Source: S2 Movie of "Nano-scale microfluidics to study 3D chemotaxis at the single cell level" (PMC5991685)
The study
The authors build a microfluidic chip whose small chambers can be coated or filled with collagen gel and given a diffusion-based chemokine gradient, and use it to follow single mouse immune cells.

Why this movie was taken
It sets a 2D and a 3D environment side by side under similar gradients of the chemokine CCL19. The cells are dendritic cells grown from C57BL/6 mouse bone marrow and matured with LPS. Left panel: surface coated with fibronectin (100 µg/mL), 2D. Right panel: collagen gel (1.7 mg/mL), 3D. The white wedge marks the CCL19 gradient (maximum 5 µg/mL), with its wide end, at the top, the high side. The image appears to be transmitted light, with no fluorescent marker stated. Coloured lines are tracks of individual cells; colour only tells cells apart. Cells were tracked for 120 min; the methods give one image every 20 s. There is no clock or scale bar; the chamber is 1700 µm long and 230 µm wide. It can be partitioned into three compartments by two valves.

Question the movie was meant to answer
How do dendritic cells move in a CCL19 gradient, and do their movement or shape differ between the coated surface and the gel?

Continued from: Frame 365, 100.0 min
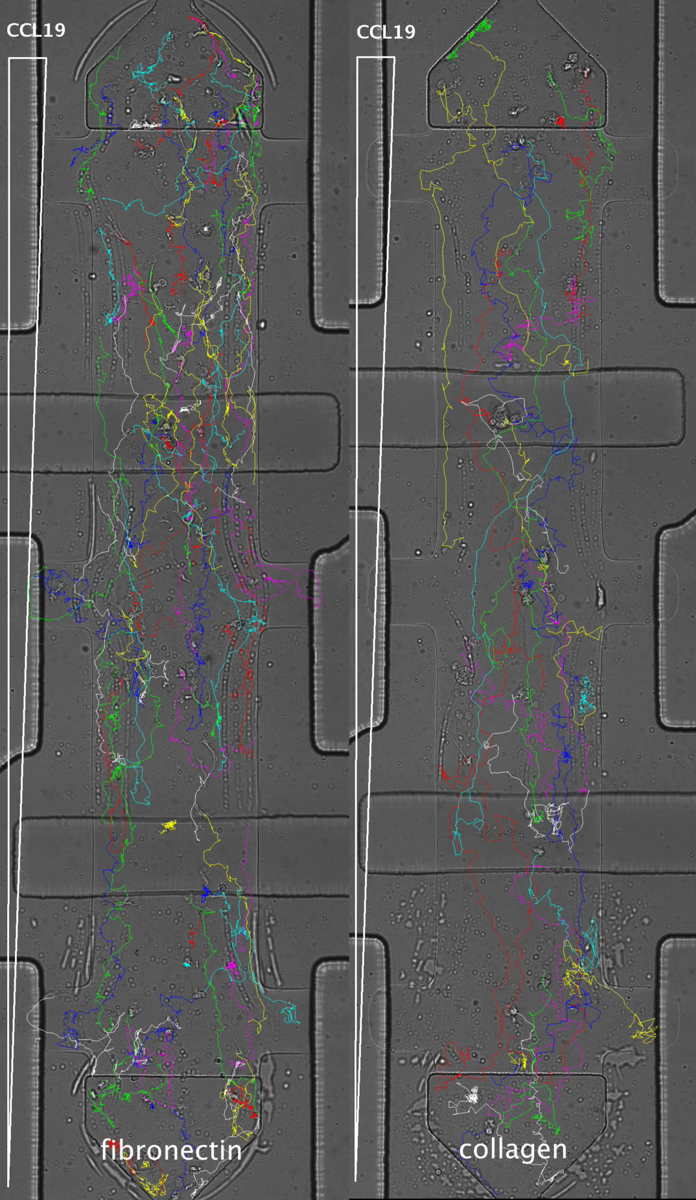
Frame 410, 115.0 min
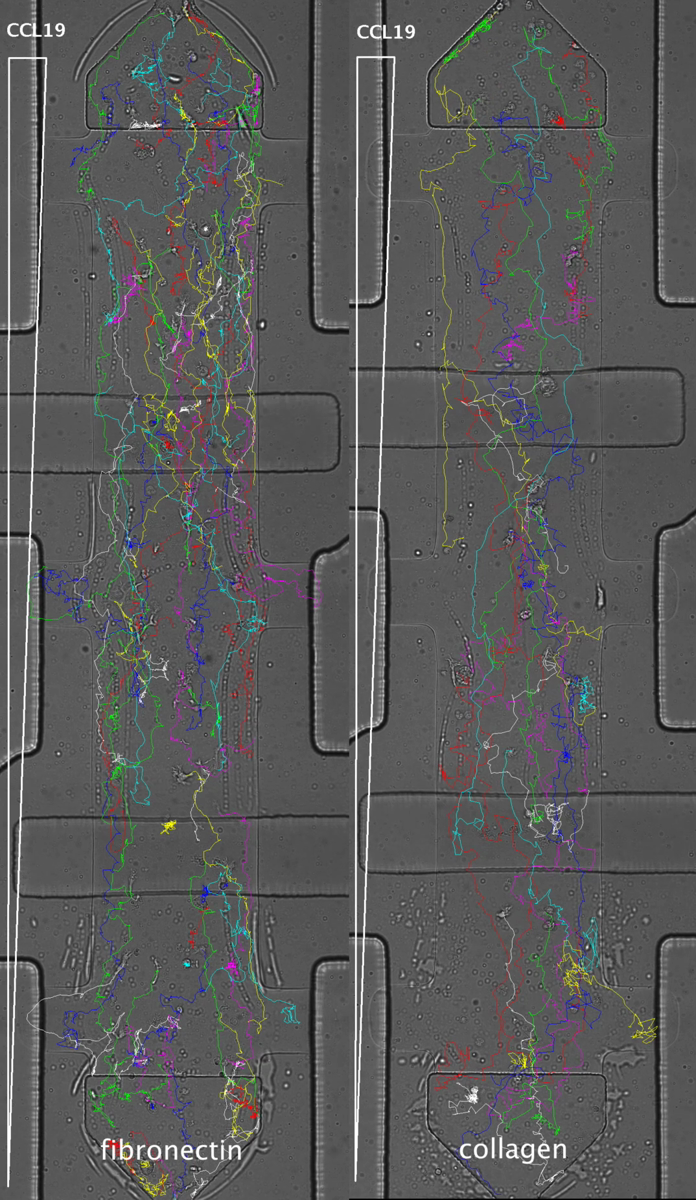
Dendritic cells in collagen are still starting fresh climbs while others reach the CCL19-rich end, so the gradient probably remains readable late on. From toward the low end, one cell climbs roughly 130 µm (judged from chamber width). Another path now runs deep into the tip, and a cell between the valves moves obliquely toward the high side. A further cell gains about 50 µm in seven minutes, then largely stalls below the tip.

In the upper valve, the large ragged cell and its newcomer part in nearly opposite directions. The ragged one edges up, then crosses the chamber; the newcomer heads toward the other wall. Contact may have suppressed the fronts facing each other, or separate pores drew them apart. Either way, local cues seem able to outweigh CCR7 guidance for a time.

On fibronectin, climbs are as frequent as before: about thirty-two track segments gain more than 30 µm, up to roughly 80 µm, and two descend that far. They include cells near the low end, so the cue still reaches them. One late sideways track into the upper opening could be a tracking error.

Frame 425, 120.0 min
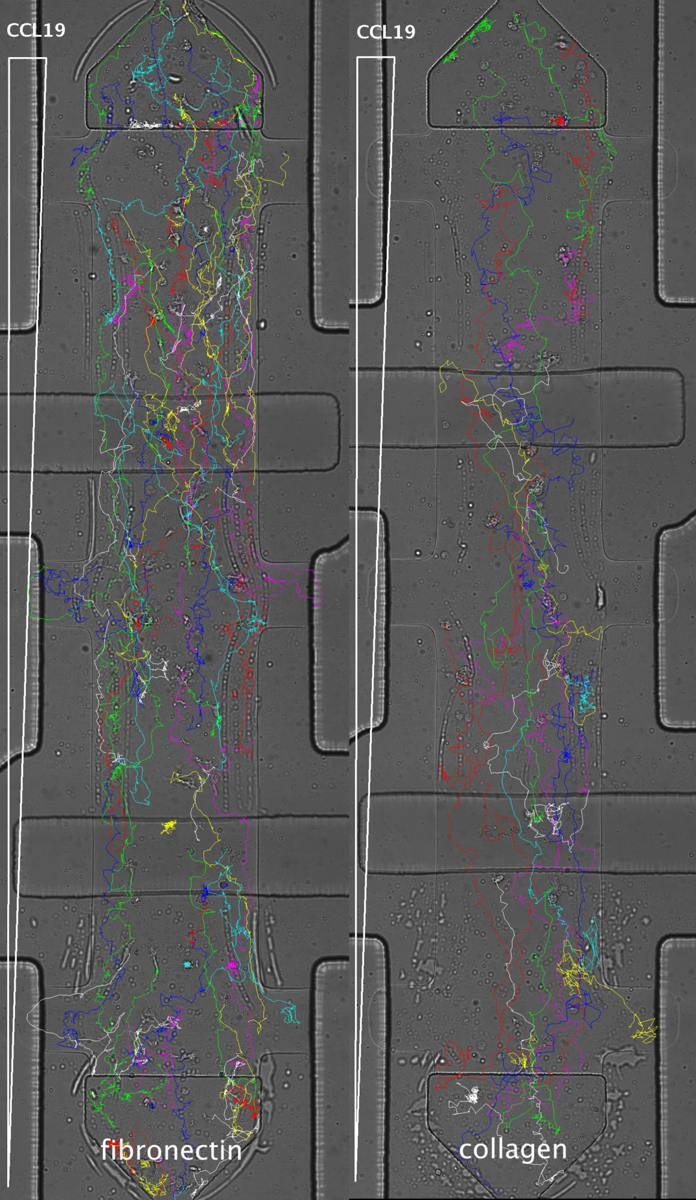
Dendritic cells in collagen end the two hours still responding, but unevenly. The large ragged cell leaves the upper valve and climbs roughly 30 µm (judged from chamber width), mostly in the first two minutes. The newcomer it parted from reaches the wall, climbs briefly, then hooks back. Probably the ragged cell consolidated one front, while the newcomer met a dead end and repolarised. Another cell just below the valve gains about 30 µm, whereas one below the tip turns sideways. The long tracks that vanish are lost tracking.

On fibronectin, the sideways track in the upper opening bends coherently toward CCL19, gaining about 35 µm, so my suggestion of a tracking error looks less likely. Elsewhere nineteen short track segments climb more than 10 µm and three descend that far, so guidance persists there too.

Overall, compact collagen cells made the fastest and longest climbs, and fibronectin cells climbed almost as consistently toward CCL19 but more slowly, probably because adhesions must be released. Early movement in the same chambers had no clear direction, which argues against chamber shape alone. Without a no-gradient control in view, chemotaxis remains an inference.

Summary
LPS-matured dendritic cells are known to sense CCL19 through CCR7, which biases actin-driven fronts while myosin contracts the rear. At 0 min cells lay scattered: many branched or clustered on fibronectin, compact or elongated in collagen. For about 16 min they moved with no clear overall direction in either chamber. Between 16 and 24 min both populations turned toward CCL19, and from 40 min nearly all substantial movement in both was up the gradient. Collagen cells were faster: the best averaged 9–13 µm/min over long runs, judged from chamber width, with pauses, detours and shared paths that suggest gel pores and walls shaped routes. Fibronectin cells climbed almost as consistently, with best gains of roughly 70–100 µm per 15 min against 130–170 µm or more in collagen. Both reached the narrow tip, and climbs continued to 120 min.

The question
Largely answered for movement. Scoring net climb along the gradient over total climb and descent of track segments (1 = all upward), fibronectin and collagen scored 0.14 and 0.17 in the first 16 min, 0.64 and 0.67 at 16–24 min, and 0.85 and 0.89 after 40 min. Direction was therefore similar and speed differed: the upper 5% of segments gained at least 37 µm per 8 min on fibronectin and 66 µm in collagen. Segments are pieces of tracks, not whole cells. Shape differed too: fibronectin cells were branched, and several later became long with one front and a trailing rear, whereas collagen cells were mostly compact, with one fan-fronted cell. Chemotaxis is likely. The long chamber alone cannot explain the bias, because it was there before the bias appeared, but there is no gradient-free control. One chamber per condition cannot separate surface effects from unequal gradients.

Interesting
1. *A delayed turn toward CCL19.* Both chambers switched at about 16–24 min. In collagen the part farthest from CCL19 was still unbiased then and followed at 24–32 min. Probably the gradient was still spreading; diffusion-based collagen devices can need 30–120 min [PMC9395945]. Confidence: high for the delay, moderate for the spatial order, low for the cause. Test: image fluorescent CCL19, and start cells after the gradient is stable.

2. *A broad front with slow advance.* The fan-fronted collagen cell gained about 20 µm while a compact cell passed it and gained about 130 µm (26–41 min), and another passed it after about three minutes of contact (52–55 min). Its protrusion may be split among pores, or its nucleus may limit passage; leukocytes elsewhere use the nucleus to choose larger pores [PMC12307229]. Confidence: high for the lag, low for the mechanism. Test: label actin and nucleus, vary pore size, and inhibit Arp2/3 or myosin.

3. *Shared routes in collagen.* Near-overlapping wall paths could reflect a gap at the wall or a channel opened by leading cells. In the companion movie of stained collagen, a dendritic cell enters a gap that was already there and leaves it, which shows that cells can use existing spaces. Confidence: moderate for sharing, low for the cause here. Test: image collagen before and after passage, and compare cell-free walls.

